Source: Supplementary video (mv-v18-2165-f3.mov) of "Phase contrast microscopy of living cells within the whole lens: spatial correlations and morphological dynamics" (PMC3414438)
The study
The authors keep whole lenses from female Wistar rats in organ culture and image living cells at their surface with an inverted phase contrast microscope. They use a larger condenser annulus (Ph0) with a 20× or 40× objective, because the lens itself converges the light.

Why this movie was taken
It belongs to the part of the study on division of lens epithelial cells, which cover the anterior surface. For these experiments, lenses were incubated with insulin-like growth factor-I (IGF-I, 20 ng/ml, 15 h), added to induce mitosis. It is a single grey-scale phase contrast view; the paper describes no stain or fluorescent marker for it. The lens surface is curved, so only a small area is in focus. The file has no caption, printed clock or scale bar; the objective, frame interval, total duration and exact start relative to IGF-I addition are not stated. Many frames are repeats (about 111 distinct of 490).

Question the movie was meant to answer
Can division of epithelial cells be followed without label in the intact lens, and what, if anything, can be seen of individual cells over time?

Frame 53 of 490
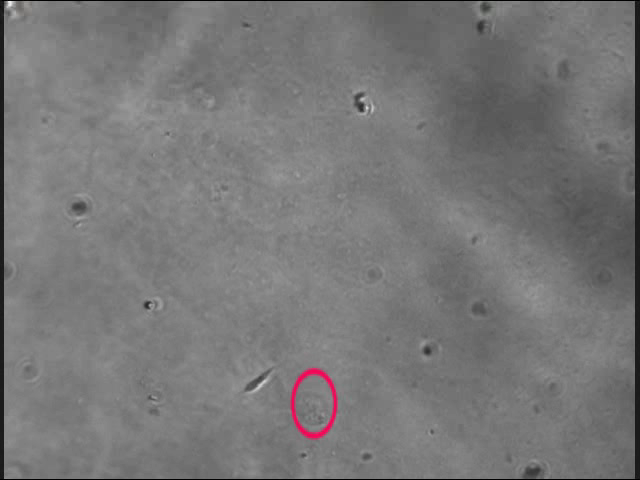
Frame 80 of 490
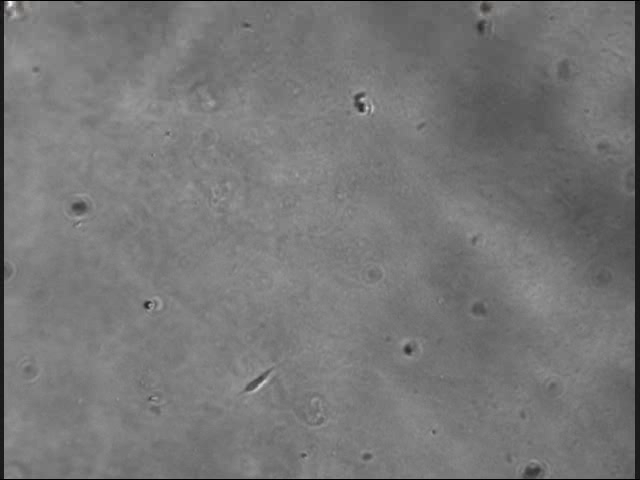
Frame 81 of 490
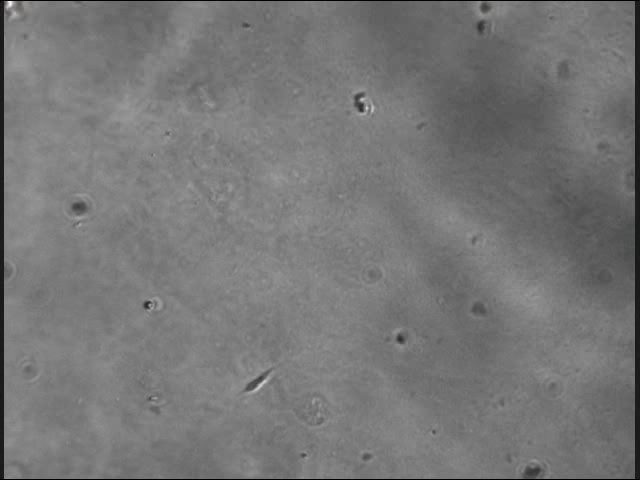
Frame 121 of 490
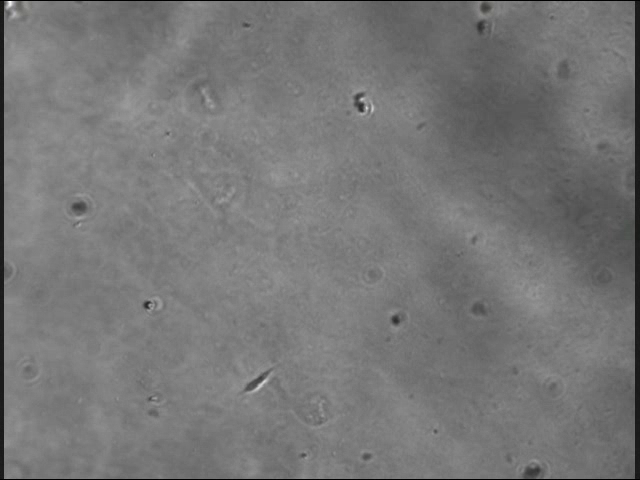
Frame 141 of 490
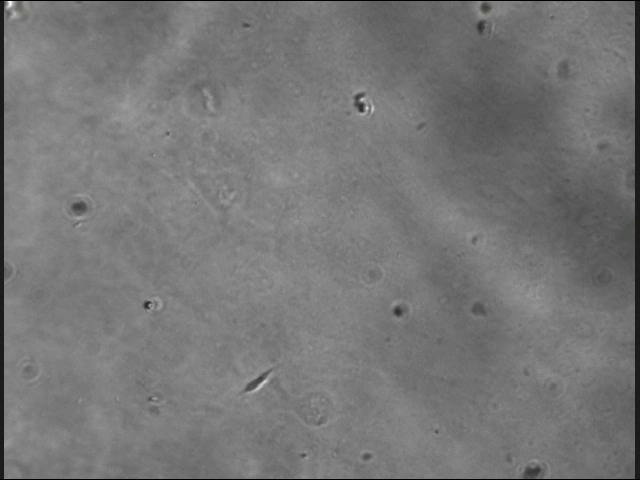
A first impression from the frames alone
Three cells appear to enter mitosis close together but leave metaphase far apart. Seen: the farthest cell has pale clumps by about 42-53, the third cell gathers pale material by about 69-80, and the intermediate cell shows a paler group and outline by about 80-83. Chromosome separation is first evident at about 281, 371 and 399-413. The spread at entry, roughly 30-40 frame numbers, therefore grows to roughly 120 at exit. The notes call entry unsynchronised, but most of the stagger seems to arise during alignment and the metaphase hold. Known: the spindle checkpoint delays anaphase until kinetochores are attached. Inference: cells in this cultured, IGF-I-treated sheet may be released together from a shared cell-cycle point but differ in how easily they build a spindle. Envelope breakdown is not directly visible, the entry times are uncertain, and only three cells can be compared.

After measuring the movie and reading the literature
Dividing lens cells run at slightly different speeds
Three cells on a living rat lens show condensed chromosomes within 20 to 90 movie frames of each other but split over 120 frames, a difference that three cells cannot distinguish from normal variation, while a fourth cell beside one of them starts far later.

What cannot be tested comes first. The movie has no envelope marker, no clock, no control lens and no inhibitor, so entry, minutes and cause are out of reach. What is left is three cells followed to separation, plus one more followed only as far as a plate.

The reader's main observation stands in direction. Chromosomes separate at about 290, 370-380 and 410, a spread of 120 frames. Using chromatin texture as a stand-in for entry, the spread is 20-90 frames, median 50, and smaller than 120 in all 54 settings. The reader's 30-40 lies at the low end. All three cells are already textured in the first images, which are coarsely compressed, so part of condensation is missing from the record. The file shows one new image per ten frames, no drift and no visible splice.

Where does the gap open? For the middle cell, before the plate: it lines up after the top cell in 106 of 106 settings and holds longer in only 18. For the low cell, next to the spindle-shaped body, the answer depends on how narrow a plate must be: it holds longer than the top cell in 65 of 106, mainly at loose widths that accept its still ragged cloud. My claim is therefore limited to one of two late cells.

A fourth cell, missed by the reader, lies beside the low cell. Its nucleus becomes speckled from about 230, bright about 350 while still round, and bar-like by 450-480. Two points follow. Pale clumps can appear before the nucleus loses its round shape, so in the other cells they may mark prophase; inference: envelope breakdown could itself be staggered, which would refute the reader's reading. And this cell enters 250-370 frames after the latest of the three in 31 of 31 usable settings, which speaks against one shared release. Figure 3 is mixed: panels C, D, E and I show neighbours at like stages, F and G at different stages. Loose local clustering remains possible.

Entry-to-separation times give a median CV of 0.18, range 0.10-0.54. Cultured MCF10A cells have 0.18 over a different interval. With three cells this fits ordinary variation but does not prove it. Established knowledge: anaphase waits for kinetochore attachment.

The paper says phase durations could be calculated from the video but gives none. This is a real but small stagger of a known kind; synchrony and a special checkpoint effect are not shown.

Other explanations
1) Staggered envelope breakdown (the reader's refuting case). For: the fourth cell is granular yet round from about 350 to 400 before forming a bar, and the low cell stays a round cloud to about 190, so pale clumps may mark prophase. Against: nothing decisive. About 45%; overlaps with the best explanation.
2) Shared release by IGF-I. For: three cells start near each other, and Figure 3C, D, E and I show neighbours at like stages. Against: the adjacent fourth cell is 250-370 frames later in 31 of 31 settings, and Figure 3F and G show neighbours at different stages. Loose local clustering is not excluded; about 15%.
3) Longer checkpoint hold at metaphase. Against for the middle cell (longer hold than top in 18 of 106). Undecided for the low cell (65 of 106). About 20% for the low cell.
4) Uneven frame spacing changing the 20-90 to 120 ratio. It cannot reverse order; no splice found, but not excluded. About 10%.
5) Focus, tilt, compression or the dark granule and pale bodies in the low cell distort the early proxy. About 30% that the small entry spread is largely this.

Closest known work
Nearest: PMC5077699 (opened): single-cell mitotic duration, MCF10A CV 0.18, uncoupled from cell-cycle length. Same: limited spread in mitotic time. Differs: cultured lines, reporters, breakdown-to-reformation. Left as new: only the label-free stage timing of three cells in a whole rat lens.
PMC7877541 (opened): phase contrast split into prometaphase (about 21 min DLD-1, about 15 min RPE-1) and metaphase; the tetraploid delays lay in metaphase. Differs: cultured lines, many cells.
PMC11296703 (opened): checkpoint-dependent delay in cells without centrosomes; perturbed cells.
PMC4197447 (opened): time-lapse of zebrafish lens epithelium with histone label; passages read concern proliferation zones and division orientation, not stage durations.
PMC3414438: the source (opened). Gierthy 1968 (frog lens), cited there, was not available.

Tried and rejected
My first report said the gap opens before the plate in both late cells and that neither holds longer. The wider test upholds this for the middle cell only; withdrawn for the low cell. I also said the variation was 'no larger than normal'; CV runs 0.10-0.54 by setting, so withdrawn. Entry spread 30-40 came from two thresholds; other thresholds in a check give 50-80.
A check used wrong centres for two cells and was discarded; a check replaced it but its minor axis missed the low cell's plate until about 340. A check width values for the fourth cell before about 220 are noise. Red circles inflate texture and their frames are skipped. Two of three texture controls in a check were contaminated; control 2 stays at 2.2-2.7. A check crashed and was rerun as a check. In 56 of 162 line-up settings at least one cell never met the criterion. Search 28 found nothing on IGF-I synchrony in lens; searches 13-15, 17, 18, 24, 25 gave no mammalian lens stage timing.

